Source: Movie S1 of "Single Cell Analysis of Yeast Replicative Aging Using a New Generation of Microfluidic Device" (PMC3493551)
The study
The authors build a microfluidic chip for following single budding yeast (Saccharomyces cerevisiae) mother cells as they age. Cells are loaded by a brief high-speed injection into the gap (about 4 µm) between soft PDMS "pensile" columns, which hang from the channel roof, and the cover glass. Fresh medium then flows continuously and is meant to wash away daughter cells. Replicative lifespan is the number of daughters a mother produces.

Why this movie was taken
It shows a typical experiment on the chip. Bright field only, single panel, no fluorescent marker. The square outline is presumably one column seen from below or above; most experiments favoured 40 × 40 µm columns, but the size here is not stated. Strain and growth medium are not stated for this movie. One image every 10 min; 288 frames, so about 48 h if every time point is included. No printed clock or scale bar.

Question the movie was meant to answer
What happens to a cell loaded under a column, and to the daughters it produces, over time in the flowing medium?

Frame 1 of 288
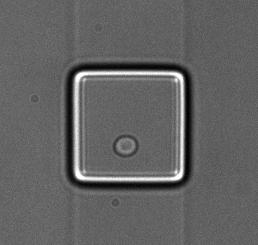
A single budding yeast cell sits pinned between the soft column and the cover glass, alone and with no visible bud. It is probably in G1, although a bud lying above or below it, or one too small to resolve, could be missed. In *S. cerevisiae* generally, a cell that has grown enough passes Start: G1 cyclin-Cdk1 activity commits it to division, and Cdc42 directs actin and secretion to one site, where a bud grows. After mitosis and cytokinesis, daughter-made enzymes digest the septum and free the smaller daughter. The mother keeps her old wall, a chitin bud scar and, from other work, most ageing factors such as rDNA circles and damaged proteins, so daughters start young while she ages. In rich glucose a cycle takes roughly 90 min, so 10-min sampling should catch each bud.

The chip exploits this size asymmetry: the large mother should stay gripped while medium feeds her and carries off slimmer daughters. The cell's smooth, slightly oval outline and intact refractile rim suggest it survived loading; the rounded centre may be a vacuole, though defocus could produce it. Its previous divisions are unknown, so the coming test is whether it buds, stays trapped and loses its daughters.

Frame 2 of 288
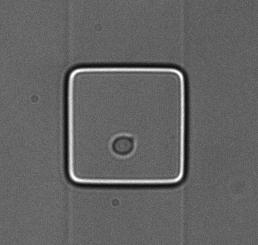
The mother has probably begun to bud: her smooth outline now comes to a small, dark point at one shoulder, where a moment ago the wall looked evenly curved. If so, she has passed Start. At such a site, known from other work, Cdc42 has polarised actin cables and exocytosis, and a septin ring marks the future neck. Turgor then pushes out the locally softened, newly made wall, while the rest of the mother's wall hardly expands. A visible bump within one 10-min interval fits the usual pace of emergence.

The focal plane also changed, reversing the cell's contrast, so a tiny bud already present may only now be resolved, and the mother's apparent size and interior cannot be compared. That makes the earlier G1 reading less certain. Continued growth of the point would confirm a bud. She remains held under the column, with no separate daughter yet.

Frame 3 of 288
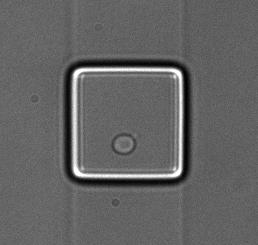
The mother shows no clear progress in budding over these 10 minutes. Her outline is again a smooth oval, and the dark point on her shoulder is no longer distinct; only a very faint light spot remains just outside the wall there. Yeast do not normally take back a bud once it has emerged, because its new wall is built outward and kept by continued secretion. The focus has shifted again, so either a small bud at that shoulder is now out of the focal plane, or the point was never a bud. My earlier "probably begun to bud" should therefore be read as only possible, and whether she has passed Start is still open.

If a bud is there, polarised secretion should make it too large for defocus to hide within the next few frames. She stays gripped in the same place, with an intact outline and no separate daughter.

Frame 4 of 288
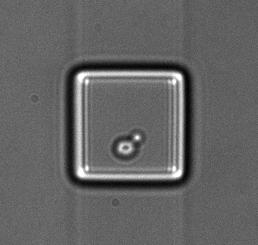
The mother is now clearly budding: a small rounded body sits against the same shoulder where the dark point and then the faint light spot appeared. This supports the original bud reading, so my doubt after the last frame was probably due to a small bud lying out of focus. A passing cell caught there is possible, but the matching position makes it unlikely. The strong focus change exaggerates both outlines, so I cannot say how much the bud grew in these 10 minutes.

She has therefore passed Start, and loading did not stop her cycle. In budding yeast generally, DNA replication begins at about the time the bud emerges, while myosin V (Myo2) carries secretory vesicles, and later pieces of vacuole, along actin cables into the bud. Her nucleus and DNA are not visible here, so S phase is inferred. The bud still touches her, probably joined by an open neck; division and release are yet to come.

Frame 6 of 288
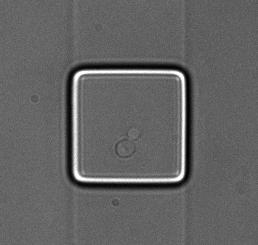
The mother is still building her first daughter under the column. Now that focus is better, the bud appears as a round body a little over half her diameter, so perhaps a fifth of her volume. If it emerged around the second frame, it has had about 40 minutes to grow, a normal pace that suggests the cell is being fed. Focus still differs too much between time points to measure a growth rate.

The bud's roundness fits what is known of the later bud cycle: mitotic cyclin-Cdk1 activity spreads secretion from the tip over the whole bud surface, so it swells evenly. She is probably in S or G2, though no nucleus or spindle can be seen.

The bud has also swung some 20 degrees around the mother, whose centre hardly moved. Flow may have rolled the pair slightly, although defocus could account for part of this. The bud stays against her, so nothing shows separation yet, and the column still holds her.

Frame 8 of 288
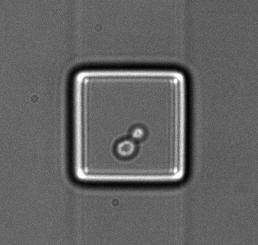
The mother is still enlarging her first bud, now about an hour after it probably emerged. The best evidence is the distance between the two cell centres, which defocus distorts less than outlines: it has widened by roughly 15 to 20% in 20 minutes while the mother stayed put. Since her own wall hardly expands, most of that gain is probably the bud's radius, although a change in the pair's tilt could add to it.

At this age a well-fed yeast would usually be in G2 or mitosis, with Kar9 and dynein drawing the spindle to the neck so that one chromosome set enters the bud. None of this is visible, and the bright centres come from defocus, not nuclei.

The bud has also swung about 10 degrees, mostly in the last 10 minutes. A joined bud can turn only if the mother turns too, so flow may be rolling the gripped pair. The cells still touch; cytokinesis may or may not have occurred, but release has not.

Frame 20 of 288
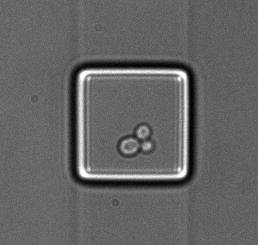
The mother has finished her first cycle, completed a second and is now growing her third bud. Her second bud appeared beside the neck of the first about 70 minutes after that one probably emerged, and the third followed about 80 minutes later: a steady, well-fed pace. Because a new bud requires the previous mitosis to be complete, the mother was probably already in late mitosis or cytokinesis in my last note, later than I suggested.

The first daughter stayed touching her for about an hour of the second bud's growth, then disappeared within a single 10-minute interval, presumably carried off by flow once septum digestion let her go. The second bud stayed with the mother, so it was hers. It now sits beside her as daughter two, probably divided but not washed away.

Each new bud forms next to the last, as in axial budding, where Bud3, Bud4 and Axl2 mark the old septin site for Cdc42. That would fit a haploid, but diploid mothers can also do this.

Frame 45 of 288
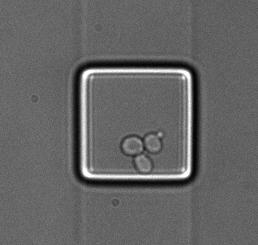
The mother keeps dividing while daughter two, still lodged beside her, has become a budding cell in its own right. Over these roughly four hours the mother starts her fourth and fifth daughters, about 100 minutes apart, as small buds in the crevice beside her. The fifth is now the large elongated cell against her; no sixth bud is clear yet, and whether the fifth has divided cannot be seen.

The retained daughter has passed Start three times: its first bud appeared about 50 minutes into this interval, the next roughly 100 minutes later, and a tiny third is on it now. In other work, small newborns must grow longer in G1, diluting the Start inhibitor Whi5, before budding; this one first budded about 80 minutes after the mother moved on to her next bud. That first bud emerged on the flank nearer its birth neck, and only the latest points away from the mother, so it does not show the distal budding typical of diploid daughters, although the daughter may have turned.

Flow is removing the other cells. The mother's third and fourth daughters, and the retained daughter's first two, each vanish between images, about when the next bud starts. Clearance works, but daughter two escaped it long enough to reproduce.

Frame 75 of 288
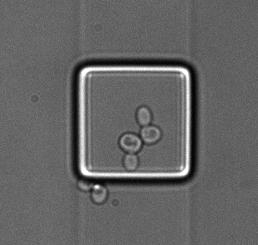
The mother keeps cycling with no sign of slowing: over these five hours she makes four more buds, each about 80 minutes after the last. Each new bud appears in the crevice beside the previous daughter, which leaves within 10 to 30 minutes. She has now started nine in all and carries the ninth as a well-grown bud or daughter.

Daughter two, her neighbour, has become a second trapped mother. It has stayed in place throughout, has grown larger, presumably too large to be flushed, and sheds its own buds from the pole facing away from her, also about every 80 minutes. Reuse of one pole fits either axial or bipolar budding, so ploidy stays open.

For about an hour the pair had company. A group of three cells appeared under the column between two images, detached from the family, and within 40 minutes more than a dozen cells lay there, up from four. Division cannot be that fast, so most drifted in from upstream, as did the clumps snagging on the column's edge. Nearly all of them were then gone between one image and the next, while mother and neighbour stayed gripped.

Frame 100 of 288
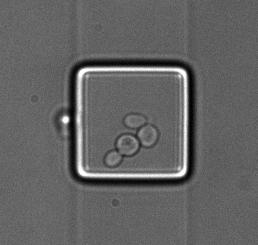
The mother is still dividing without slowing: she starts three more daughters in about four hours, with new small buds about 80 minutes apart. She has completed roughly eleven and carries a twelfth, well-grown bud. Her buds keep emerging from the side facing away from her neighbour. All three times the new bud appears beside a daughter that is still touching and is gone 20 to 30 minutes later, so flow is removing daughters about once per cycle, probably soon after septum digestion. They do not leave as unbudded newborns: just before each departure two small bodies lie beside the old neck, one against the mother that stays, and one at the daughter's end that goes with her. The daughters therefore seem to pass Start almost in step with the mother, from a site near their birth neck. That would suit axial budding, though the parent of each small body is judged only from contact.

The neighbour behaves as a second trapped mother, making buds from its outer pole slightly faster, roughly every 70 to 75 minutes. Its latest daughter has swung aside but not left. In other work, bud-to-bud intervals stay even until the last few divisions (PMC8973578), so this steady pace suggests that neither cell is yet near senescence. A large clump of cells snagged on the column and washed off without dislodging either one.

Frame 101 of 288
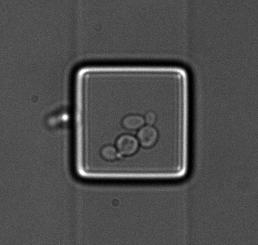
The mother has probably divided again and is starting her next bud. Her latest daughter has swung about 20 degrees around her without moving farther away, and a tiny bright body now sits in the crevice it left, near the old neck. If this is a bud, the mother has completed cytokinesis and repolarised beside her last septum, and the daughter is held at most by a partly digested wall. The spot could instead be light refracted where the two walls meet, so it needs to grow to be convincing.

The neighbour gains a small body at its outer pole, beside its displaced daughter. A bud there fits its earlier habit, but half its diameter is fast growth for 10 minutes. The bud was probably out of focus or hidden before, or a drifting cell has lodged there; it could also belong to the daughter, which it touches. Both trapped cells hold their places, and neither daughter has been flushed.

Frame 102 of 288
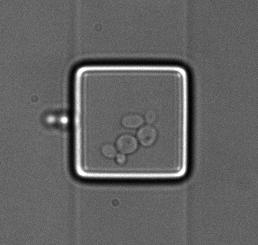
The mother has almost certainly begun her next bud: the tiny bright body beside her old neck is now a distinct round body nearly half her diameter, seated against her wall in the same crevice. Growth at the same site makes light refracted between two walls an unlikely explanation. That is a lot of growth for 10 minutes, so the bud was probably larger than it looked in the last frame, partly hidden or out of focus. It also touches the previous daughter, and daughters here often seem to start a bud at about this moment, so its seat against the mother's wall is what makes her the likelier parent.

If so, she has passed Start again while that daughter still lies against her. Septum digestion or flushing therefore lags behind her next cycle, which does not wait for release.

The neighbour's small outer body keeps its place and size, favouring a bud over a drifting cell, though its parent remains unproven. No daughter has been flushed.

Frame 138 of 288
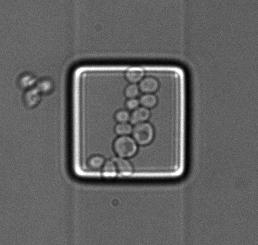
Both trapped mothers keep dividing steadily through these six hours, while cells gather around them. The mother's new bud was real: within half an hour a long daughter occupied its place. Four more buds then follow at her far side, about every 75 minutes, where daughters and their own small buds pile up, largely clear and gather again. She has started about seventeen; crowding leaves an uncertainty of one or so.

The neighbour loses its large daughter first. The small body at the outer pole then grows to full size and leaves in turn, with a tiny successor in its place, which confirms that it was the neighbour's bud. Further buds follow about every 70 minutes, each beside the last, so the site works its way around from the outer pole toward the crevice near the mother, or the neighbour slowly rolls.

About eight smaller cells now stretch from there to the column's edge, where an hour earlier there were about three. Several, including two large ones, appeared together between two images, soon after a clump had snagged on the edge nearby, so most of the rise is arrivals from upstream; retained daughters budding add the rest. Several clumps struck the column and left without dislodging either mother. Both remain intact, the neighbour slightly larger; neither shows arrest or death.

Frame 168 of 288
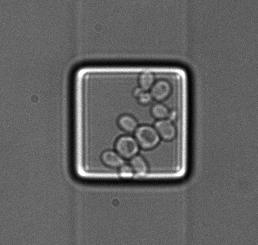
The mother is still producing daughters with no clear slowing. Over these five hours four new buds appear at her far side about 75 to 80 minutes apart, and grow into large oval cells that mostly leave. She has started about twenty-one, give or take one for the crowding.

The neighbour now buds into the notch beside the mother: tiny bodies appear there four times, about every 70 minutes, and are followed by oval cells. That is the neighbour's own rhythm, while the mother's buds come at a slightly slower pace on her far side, so the neighbour is the likelier parent. The site lies roughly 70 degrees around from its earlier outer pole, reached step by step rather than by a jump to the opposite end, which fits adjacent budding or a slow roll of the cell better than a switch of pole.

A large cell farther out, probably one of those that drifted in just before, acts as a third trapped mother. Its small bud becomes a nearly full-sized one, joined by a visible neck, within 50 minutes, showing that cells across the column remain well fed.

Cell number fluctuates around ten to thirteen without net gain. So many dividing cells would otherwise multiply severalfold, so losses to flow now roughly balance production and arrivals.

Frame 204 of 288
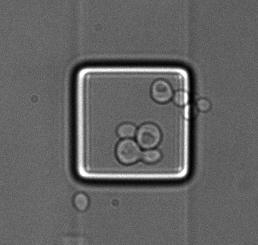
Both trapped mothers survive another six hours, and the original mother is still dividing but has begun to slow. Her bud-to-bud intervals, about 75 to 80 minutes until now, lengthen to roughly 110, 120 and 130 minutes. In other work, these intervals lengthen as yeast near the end of life (PMC8973578), and growth continues through the longer cycles (PMC10464983); she and the neighbour are each some 6 to 8% wider than six hours ago. Her present bud, roughly the twenty-fourth, is about half her width and joined by a visible neck after an hour of growth.

A small body also recurs in the crevice between the two mothers, still every 70 to 75 minutes. Since the original mother has slowed and this rhythm has not, the neighbour is its probable parent. The dark internal regions in the neighbour and third mother may be enlarged vacuoles, common with age, but nothing here labels them.

Clearance is episodic rather than steady. A large, angular cell stayed against the neighbour for about five hours, with a small body, probably its bud, at one end, then vanished within the last hour along with most of its crowd. Long retention therefore does not guarantee a permanent grip. The third mother remains, with a chain of cells trailing past the column's edge.

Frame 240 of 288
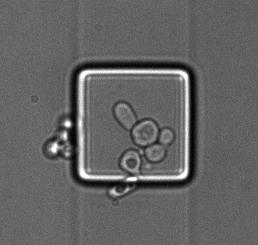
The original mother has died, ending her replicative life at about 23 completed daughters and an unfinished twenty-fourth. That last bud lengthened abnormally, stayed joined for three hours, more than twice her usual cycle, and swung past the column's edge on a drawn-out neck. About two hours in, the mother shrank within one 10-minute interval to a dark-centred remnant, which suggests lost turgor and membrane integrity. The bud was still plump then and collapsed 10 to 20 minutes later; both stay unchanged for over three hours. Death spreading through an open neck after a stalled cytokinesis would explain the order. In other work, some old mothers make elongated last daughters, often linked to altered rDNA silencing. Mechanical damage remains possible, because a group of small cells lodged beside her and the bud swung over in that same interval.

The neighbour survives, later angular and granular. As the mother collapses, the neighbour puts out a bud on the crevice side, which becomes elongated and is lost two hours later; a second bud has just emerged close by and also grows elongated. This budding without the mother shows that the crevice buds were at least partly the neighbour's, but her intervals have lengthened from 70 to about 90 and then 120 minutes. A tiny bud on her opposite side grows within an hour, although the adjoining cell, a recent arrival, could be its parent.

The third mother and most of the crowd vanished in the same 10 minutes as the first elongated daughter, nearly two hours before this frame, probably flushed out: the third mother's lifespan is censored, whereas the original mother's ended in death.

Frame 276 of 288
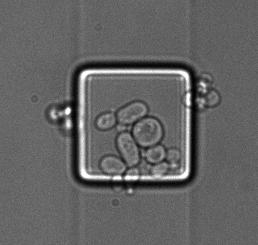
The neighbour is still alive six hours on, but her cycle has slowed sharply. About 80 minutes in, some 190 minutes after her last bud, she puts out a new one where her elongated daughter had lain, and it becomes another elongated cell within about 80 minutes. No further bud is securely hers in the nearly five hours since, although a tiny body in the crevice late on has no clear parent and crowding could hide others. She is rounder and about 13% wider, so her earlier angular, granular look did not signal imminent death. Swelling while division stalls matches senescent yeast in other work, which keep growing through a prolonged G1 (PMC10464983), but no marker of her cycle stage is visible.

Both elongated daughters soon bud from one end. The first one's offspring is a shorter oval, so the long shape is neither lethal nor clearly inherited. In other work, some ageing mothers make elongated daughters whose descendants return to normal shape. These daughters swing too much for their budding poles to reveal ploidy.

The dead mother's remnant slides to the column's edge and out over about 20 minutes, between three and four hours in. A dense clump then sits just outside where it left. The remnant had begun to move before that clump is seen, so drag on the protruding bud or a passing clump may have freed it. Living progeny stay beside her empty place, and other small cells leave, so clearance remains incomplete.

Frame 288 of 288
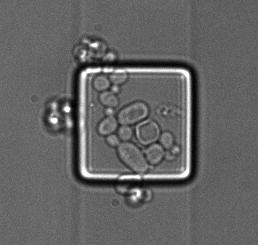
The neighbour, the second trapped mother, has died: her collapse was abrupt, although her budding had already slowed. Round and swollen 10 minutes earlier, she shrinks in one interval to an angular outline about a sixth narrower and never recovers. Grainy material appears just beyond her in the same interval and stays there, so her wall and membrane probably ruptured, releasing cytoplasm as turgor was lost. Age is a likely cause, since she had swelled for hours with no secure new bud, but squeezing of a swollen cell under the column is possible. Unlike the original mother, she takes no visible bud with her, so she probably died unbudded. Following her since birth gives roughly 28 buds, though some rest on crowded images and uncertain parentage.

The crevice body keeps growing after her collapse, so it was independent of her or belonged to another cell. About 40 minutes later one of the small cells there, probably this one, leaves, as does the first elongated daughter's oval offspring. That elongated cell then grows a new bud at its freed end, and another small body swells beside it within 20–40 minutes, showing that medium still feeds the progeny. Cells arriving with a snagged clump add to the crowd: the chip followed both mothers to death, but clearance stayed incomplete.

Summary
Budding yeast divides asymmetrically: the mother keeps her old wall and ages, and the column should grip her by size while flow removes smaller daughters. The mother, alone at 0 h, had probably budded by 10 min and clearly by 30 min. She then budded about every 75–100 min for 27 h, usually near the previous neck, starting each new bud even when the last daughter had not yet left. Her second daughter was never flushed: it budded from 4 h and became a second trapped mother, budding about every 70–75 min from 12 h to 34 h. Cells drifting in crowded the column briefly at 11–12 h and more lastingly from about 22.5 h, and loss roughly balanced production and arrival between 23 and 28 h. The first mother's last intervals lengthened to 110–130 min. After about 23 daughters she died at 36 h with an elongated, still joined bud, which collapsed 10–20 min after her. Her remnant slid out at about 43.5 h. The second mother also slowed, at the end making elongated daughters, two of which budded, then swelled and collapsed at about 46.3 h after roughly 28 buds. Her progeny were still budding at the end.

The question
The movie answers this largely. A loaded cell stays gripped, feeds and divides until death: frames 1, 6, 100 and 168 show the mother in place, and she collapses between frames 216 and 217. Daughters have mixed fates. Early on, most left within about 30 min of the mother's next bud appearing, often with a tiny bud of their own (frames 79, 87, 95). One stayed, grew too large to flush and lived out her own lifespan (frames 25 to 279). A third trapped mother, probably a cell that drifted in (frame 136), was lost before death (frame 230). Clearance was therefore episodic and incomplete. Lifespan is good only to within a few daughters: crowding hides some buds after 20 h, and the first mother's divisions before loading are unknown. The departures themselves fell between images, so removal by flow is inferred.

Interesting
Elongated late daughters: the first mother's last bud and three late daughters of the second were abnormally long, yet two of the latter budded and one made a shorter oval. Prolonged polarised growth, perhaps from a delayed cycle in an old mother, could explain this. I am confident of the shapes and fairly confident of parentage, unsure of cause. Septin, histone and Whi5 reporters, plus *fob1Δ* or *swe1Δ* mutants, would test it.

Slowing, then abrupt death: both mothers' bud intervals lengthened over the last three or so cycles, and each then collapsed within 10 min. The second had widened about 13% in her last six hours, and grainy material appeared beside her, which suggests wall rupture and turgor loss. Slowing with swelling fits senescence (PMC10464983); age versus squeezing as the final blow is open. Whi5 timing, propidium iodide, osmotic support and taller gaps would separate them.

Bud-site movement: the second mother's buds moved step by step about 70 degrees from her outer pole toward the first mother. Adjacent, axial-like budding or slow rolling could cause this; confidence is low. Bud-scar staining with Cdc42 or septin reporters in known haploids and diploids would test it.

